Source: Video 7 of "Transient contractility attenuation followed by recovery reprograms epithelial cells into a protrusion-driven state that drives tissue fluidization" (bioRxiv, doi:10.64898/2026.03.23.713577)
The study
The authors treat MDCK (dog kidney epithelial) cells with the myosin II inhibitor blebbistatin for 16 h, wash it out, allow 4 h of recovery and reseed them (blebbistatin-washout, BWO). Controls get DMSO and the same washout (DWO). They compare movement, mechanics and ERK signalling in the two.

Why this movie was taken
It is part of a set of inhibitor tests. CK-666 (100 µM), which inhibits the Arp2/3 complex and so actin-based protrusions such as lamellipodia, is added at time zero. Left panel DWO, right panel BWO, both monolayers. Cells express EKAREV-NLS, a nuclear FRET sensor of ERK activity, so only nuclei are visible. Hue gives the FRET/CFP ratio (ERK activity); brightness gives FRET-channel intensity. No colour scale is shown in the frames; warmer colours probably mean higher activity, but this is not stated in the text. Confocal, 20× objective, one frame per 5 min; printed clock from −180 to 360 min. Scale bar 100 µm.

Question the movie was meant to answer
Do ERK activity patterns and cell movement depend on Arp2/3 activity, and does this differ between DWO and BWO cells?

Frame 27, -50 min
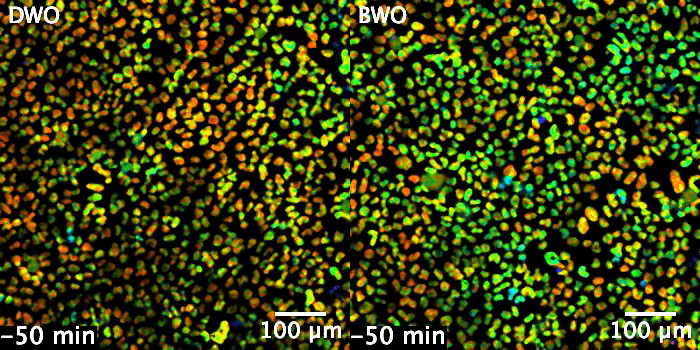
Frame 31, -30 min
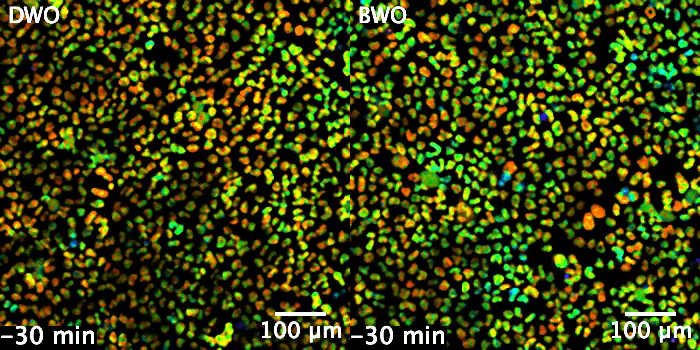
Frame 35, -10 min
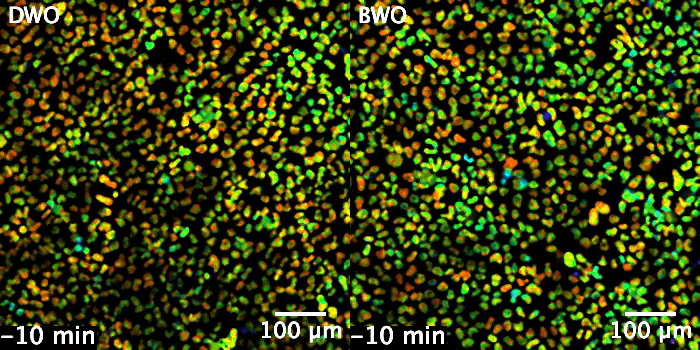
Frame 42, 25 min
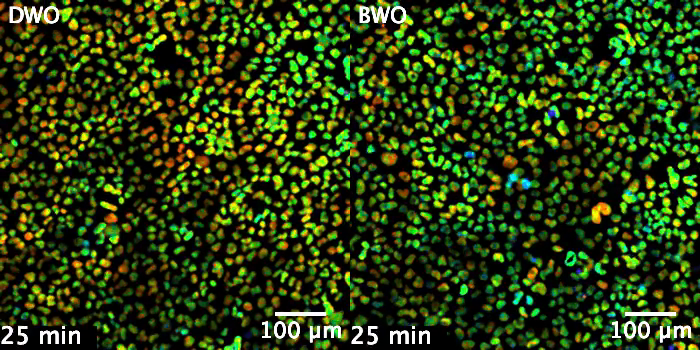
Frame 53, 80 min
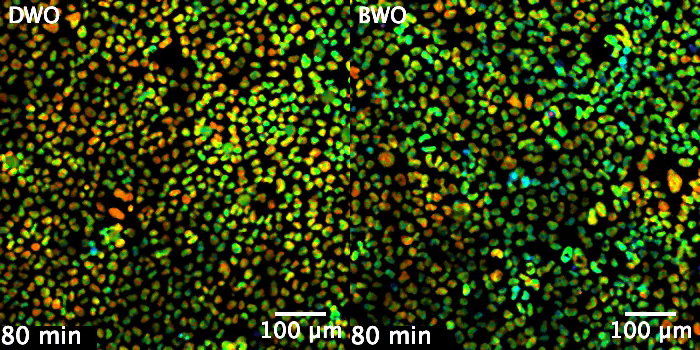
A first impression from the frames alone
One-off, near-synchronous ERK surge at CK-666 addition in BWO only. Seen: at 5 min nearly all BWO nuclei reach the warm (probably high-ERK) ratio. By 20-25 min most are low. DWO shows no surge. No front is resolved at 5 min sampling, so most cells responded within one or two frames. Known: EGFR-ERK signalling can be triggered by fluid handling, osmotic change or altered cortical tension. Inference: after myosin washout, cells may be primed so that sudden loss of branched actin, or the addition itself, crosses an activation threshold that DWO cells do not reach. The companion receptor-inhibitor movies show no such surge at addition, which argues against pure handling, but no vehicle control is shown here and those drugs would block an EGFR-dependent handling pulse.

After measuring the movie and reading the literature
Brief ERK surge when drug reaches BWO cells
Five minutes after CK-666, a drug that blocks branched actin, was added, 308 of 412 tracked blebbistatin-washout cells in one movie jumped to a higher ERK-sensor reading and by 25 min most were below where they started, while control cells only dipped; without a vehicle control or a repeat, it is not known whether the drug or the act of adding it was the trigger.

No vehicle, CK-689 or replicate exists for this experiment, so the cause cannot be settled. What can be settled is the event. Five minutes after the Arp2/3 inhibitor CK-666 was added, 308 of 412 tracked myosin-washout (BWO) cells had clearly risen in the ERK sensor, against 27 of 409 control-washout (DWO) cells. Among BWO cells with room to rise the share was 228 of 258. Another 38 of 412 neither rose nor began warm, so 'nearly all' overstates it. By 25 min 288 of 412 were below their own baseline, and the trough lasted until about 100 min. DWO cells did the reverse, a shallow dip of about half an hour. The paper's colour bar assigns warm to high ERK.

The signal is unlikely to be optical. Both panels jumped and brightened at time zero, but the colour peak comes one frame later and in one panel. Most dead debris held its colour, although two of ten objects did not. The first reader's 'near-synchronous' needs amending: 62 of 412 cells had already risen at time zero, in patches. No direction of spread was found, and a wave faster than 5 min is untested.

The trigger is inference. On adding glumetinib or erlotinib, only 4 of 238 and 9 of 279 BWO cells rose. The first reader worried that these drugs might mask an EGFR-dependent handling pulse; that holds for erlotinib, but glumetinib leaves EGFR free. A handling pulse through one receptor alone is therefore less likely, though densities, dose and handling differ. Evidence on the other side: the brightness flash is unique to this movie, some cells rose by the 0 min frame, and cells also slowed at addition in DWO and in erlotinib-treated BWO, so slowing does not prove that CK-666 was acting. CK-666 at this dose is also a radical trap and its usual inactive control is not. 'Priming by myosin washout' is untested, as is whether the sensor change needs MEK.

The paper plots the event without remarking on it: Fig 5Q shows the BWO flash and trough and the DWO dip, while the text says only that BWO patterns were disrupted. The nearest paper opened links protrusions to excitable ERK pulses, with latrunculin lowering the response, which fits the trough better than the flash. What remains new is a short BWO-only flash at CK-666 addition, seen in one movie. I score it as a real, overlooked transient of a familiar kind.

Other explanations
1. Handling or solvent pulse, stronger in BWO (40%). For: timing, stage jump and brightness flash at 0 min, early risers already at 0 min (62 of 412), slowing in both panels. Against: no warm step in Videos 5 and 6 despite a larger stage jump in Video 5 (3.4, 1.7 px); DWO does not rise. Whether the two panels were handled alike is not stated.
2. Off-target CK-666 chemistry (inside the 45% for CK-666). At 100 µM it blocks ferroptosis as a radical trap, and CK-689 lacks that activity, so CK-689 would not control for it. Against: DWO had the same drug and dipped.
3. Focus, ratio or display artefact (about 5%). For: flash at 0 min; two of ten debris objects changed hue. Against: flash is in both panels and the BWO peak is one frame later; other debris holds; sharpness at 5 min ordinary.
4. Sensor response to pH or volume, not ERK (about 10%). BWO nuclear area fell about 6%, but after the peak and partly following brightness. No MEK-inhibitor test.
5. Fast wave from several foci. Patchy onset fits; no direction or distance dependence. Unresolved.
6. Spontaneous pulse. Largest warm-fraction step in Video 4 BWO 0.039 against 0.45 here. Very unlikely.

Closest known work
Nearest opened: PMC6220176 (passages). Same: actin protrusions and ERK form an excitable loop through Ras, PI3K and adhesion. Differs: latrunculin lowers the ERK response, which fits the trough, not the surge; my passage search for Arp2/3 or CK-666 returned none. Left as new: a short surge on CK-666 addition in BWO cells only.
PMC8548211 (opened, passages): MDCK, FRET ERK sensor, transient activation after EGFR ligands. Differs: ligand stimulus, no washout or Arp2/3 drug.
PMC3726577 (opened): in stem cells latrunculin blocks force-induced ERK, cytochalasin D does not. Differs: bead force, no Arp2/3 drug.
PMC11625328 (opened, passages): CK-666 acts as an antioxidant independently of Arp2/3; no ERK surge in those passages.
PMC5112504 (abstract only): stretch activates urothelial ERK through ATP; supports the mechanical rival.
Ten title/abstract searches returned no report of an ERK surge on CK-666 addition; this is a limited search.

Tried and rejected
Global ratio shift or display rescaling: most debris holds its hue, two of ten objects do not. Defocus at 5 min: sharpness ordinary. Ceiling hiding a DWO surge: only 26 of 182 DWO cells with room rose. Front or gradient and spread from early responders: none found. Tissue stretch or contraction as cause: mean divergence goes to about zero, local divergence barely correlates with hue change (0.04 at 5 min; -0.23 at 0 min). My earlier argument that BWO slowing shows the drug already acting is withdrawn: DWO and erlotinib BWO also slow at addition. Hue was not converted to ratio because this movie's scale is not given.

